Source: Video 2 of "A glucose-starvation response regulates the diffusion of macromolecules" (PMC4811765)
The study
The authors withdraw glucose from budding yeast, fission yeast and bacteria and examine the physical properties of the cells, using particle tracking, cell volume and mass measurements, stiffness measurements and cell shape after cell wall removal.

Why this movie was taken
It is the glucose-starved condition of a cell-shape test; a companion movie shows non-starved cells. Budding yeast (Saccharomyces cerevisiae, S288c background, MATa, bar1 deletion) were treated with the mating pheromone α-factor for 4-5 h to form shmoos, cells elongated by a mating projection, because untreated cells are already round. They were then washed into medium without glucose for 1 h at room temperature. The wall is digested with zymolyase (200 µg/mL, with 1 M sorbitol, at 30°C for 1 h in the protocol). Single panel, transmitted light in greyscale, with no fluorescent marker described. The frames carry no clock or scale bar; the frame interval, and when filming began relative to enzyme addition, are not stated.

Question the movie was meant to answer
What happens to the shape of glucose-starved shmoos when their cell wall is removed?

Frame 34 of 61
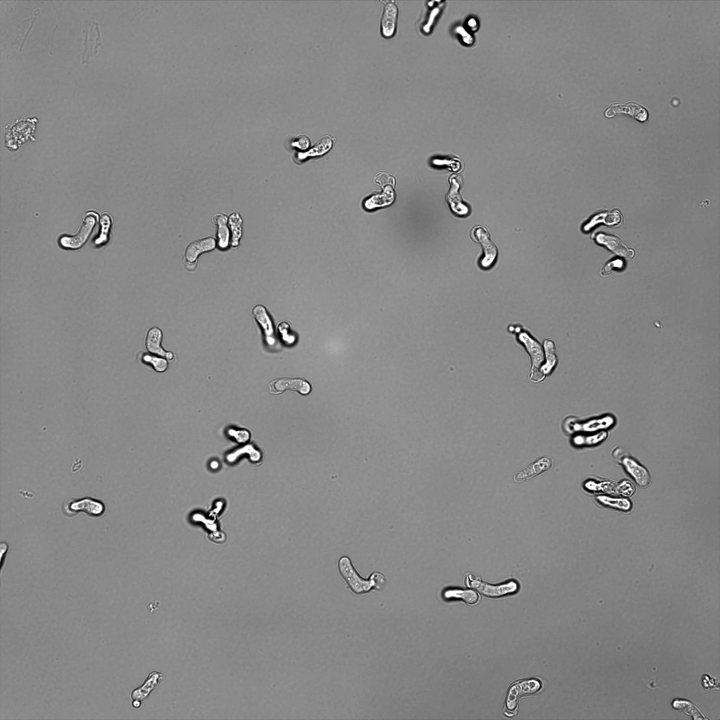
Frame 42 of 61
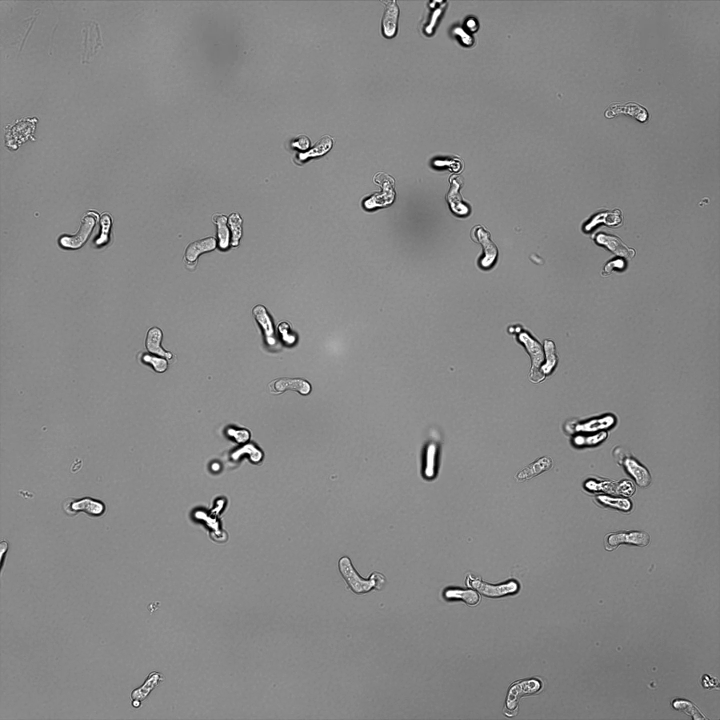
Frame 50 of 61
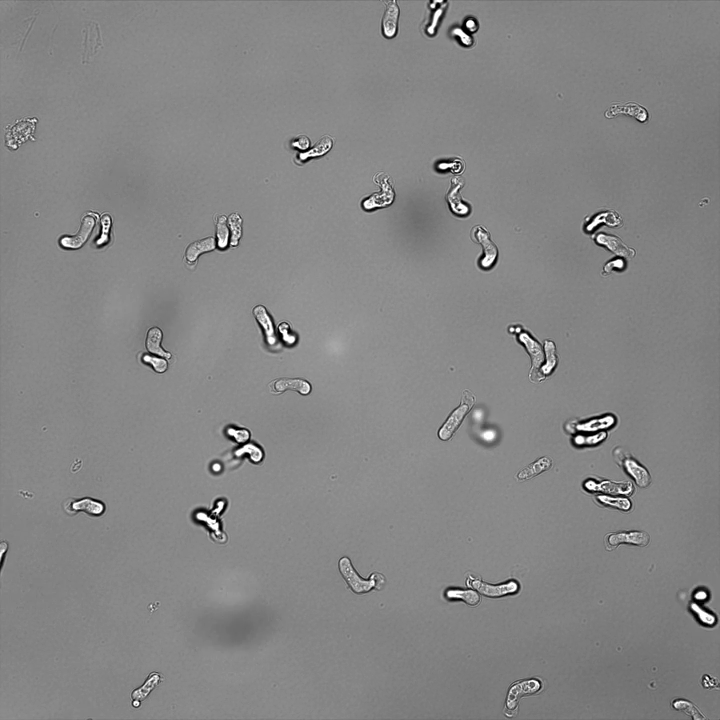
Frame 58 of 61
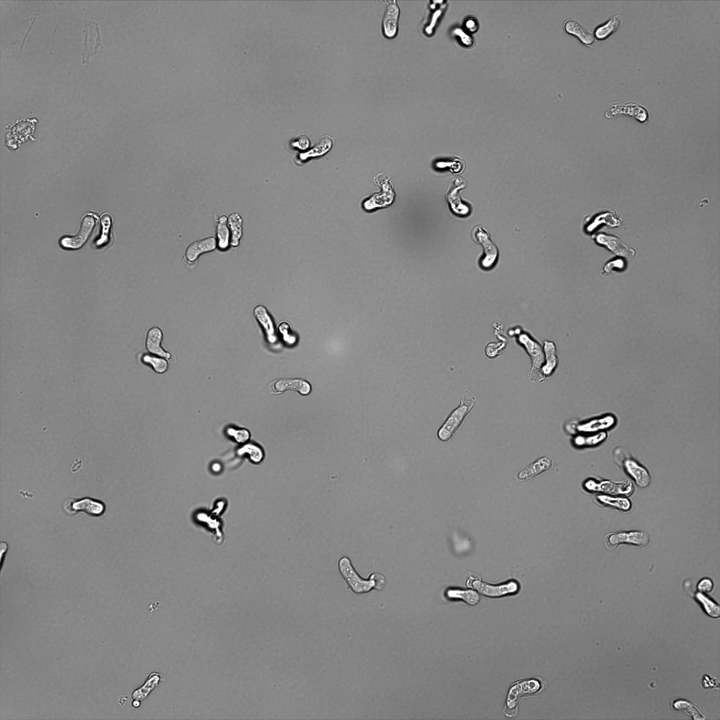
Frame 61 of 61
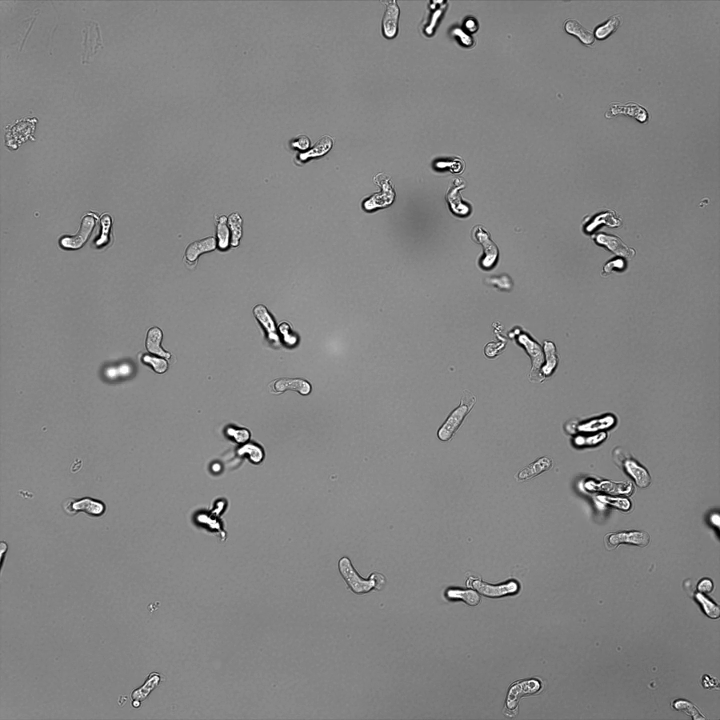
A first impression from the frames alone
A main protoplast retracts along its own arm and leaves a static sphere at the far end of an emptied sleeve. Seen: the sphere appears beyond the tip by frame 2 and stays almost the same size and in place. From about frame 28-31 the dense parent pulls away from it and keeps shortening, fast at first and then slowly. Faint parallel outlines later join the two. The parent stays bent and does not clearly widen. Inference: this is directional relaxation or volume loss that does not end in a ball. A fluid body losing contact with its wall should round or widen, whereas a gel that contracts or loses water could shorten and keep its bend. The onset, about 25 frames after the extrusion stalled, suggests that a bridge or wall anchor was released late. The gradual, slowing retraction resembles viscoelastic or poroelastic relaxation, which the background does not mention.

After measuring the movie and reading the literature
Starved yeast arm drains back into its body
In one sugar-starved yeast cell whose wall was being digested, the mating arm emptied while the shrunken round end refilled and widened, which looks more like slow flow of the cell contents than the contraction of a stiff gel.

A starved shmoo in Video 2 carries a small sphere beyond the tip of its mating arm. The first reader saw the body pull away from it, leaving an empty sleeve, and read this as a contracting or water-losing gel because the body seemed not to widen. Full drainage was found in one of 26 windows followed from frame 15 to 61, so what follows is a single-cell result. The decisive tests (3D volume, membrane marker, neck cutting) cannot be done here.

The retraction is real. The tip recedes about 19 pixels, fastest at frames 29-34, stopping by about frame 56, and slows roughly exponentially. Neighbours barely move after frame 26, and an empty sleeve appears.

The body does widen. In frames 10-27 the cell had already left the wall at its mother end; during the retraction that crescent refills. The lobe widens from 9.0 to 12.75 pixels. Estimated arm volume falls from 856 to 231 cubic pixels, the rest rises from 747 to 1429, and the total changes by +1 to +4% for thresholds of 100-150, but -14% at 170. The far end moves only 2.5 pixels, so a solid plug did not slide.

One control weakens the volume claim: measured the same way, a neighbour gains 16-20% in apparent volume, with width up 6-8%. Total volume is therefore known only to about 20%, and a 10-15% loss is possible. The neighbour's change is too small to explain a 42% wider lobe or a drained arm.

The best reading is slow transfer of contents from arm to lobe. That transfer is seen; surface tension as the driver and loss of a bridge to the sphere as the trigger are untested. Swelling of a previously shrunken lobe may help: two other starved cells also shrink and then refill their lobes, with only small tip movement, while others do not refill. Fed and glucose-restored cells leave sleeves while ballooning elsewhere, but the exact reversal was not found in the sampled frames of Videos 1, 3 and 5.

The source paper says starved shmoos stay predominantly elongated and infers a more rigid cytoplasm, from still images. Delayed flow after acute glucose depletion is already known in fission yeast, where most protoplasts round within 3 hours and early shape retention depends on sorbitol dehydration; energy-depleted rods can stay elongated for hours. What is left as new is one budding-yeast cell that reversed direction inside its wall. It is a caution about reading elongated outlines as solid interiors, not evidence that starved cells in general are fluid.

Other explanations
1. Gel contraction or water loss alone (first reader): about 0.1. For: slowing retraction, bend persists, and a 10-15% loss relative to the neighbour is possible. Against: it does not give a lobe 42% wider with about twice the volume.
2. Deplasmolysis or swelling of a previously shrunken lobe that pulls the arm in: about 0.15 as main cause, likely a contributor. For: two other cells also shrink and then refill their lobes; the neighbour and cell (450,595) gain apparent volume; target core fell from 1975 to 1556 px3 over f2-27 (confounded by drift). Against: the target's total rises only about 4% and its arm empties almost fully.
3. Tilt or focus: under 0.05 for the retraction (empty in-plane sleeve, static neighbours), but it does bias volumes.
4. Rigid sliding: under 0.05. Against: ends move 19 and 2.5 px.
5. Remaining wall, not stiff cytoplasm, holds the bend: compatible with all and likely, since walls are visible throughout; untested.

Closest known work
Nearest, opened: PMC6857596. Acutely glucose-depleted fission yeast protoplasts are cylindrical at first, but within 3 h the vast majority are spherical, 'with kinetics lower than that in exponentially growing cells'; shape retention depends on sorbitol dehydration; in energy-depleted cells the parts leaving the shell round up, 'suggesting a fluid content'. Same: delayed flow of starved cytoplasm after wall digestion. Different: fission yeast; no reversal and no arm-to-lobe refill inside the wall. What is left as new is only that reversal in a budding-yeast shmoo, in one cell.
PMC4850707 (opened): energy-depleted or acidified fission yeast slip from the wall sheath and stay elongated for hours; opposite outcome.
PMC4811765 (source, opened): elongated outcome only.
PMC3240611 (abstract in search only, not opened): removing the wall makes fission yeast round.

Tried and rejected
First crop was on the wrong cluster. Distance-transform volume was threshold-unstable; replaced by midline widths. Volumes before f26 are rough because the field drifts 5-8 px. Cell (450,595): tip ring 441 to 445 px, lobe height 14 to 16, length 35 to 34; arm -10% and lobe +46% at threshold 125, but the sign of the lobe change flips at 150 and threshold 100 failed to segment it: partial only. Lower cell at (155,362): lobe collapses f7-16 and rounds f20-32 with the tip drawn back; by eye only. Near the top centre and right edge, other starved shmoos leave the mother wall and do not refill it by f61. Frame differences show no duplicated frames. No physical time constant or viscosity is given because the frame interval is unknown.

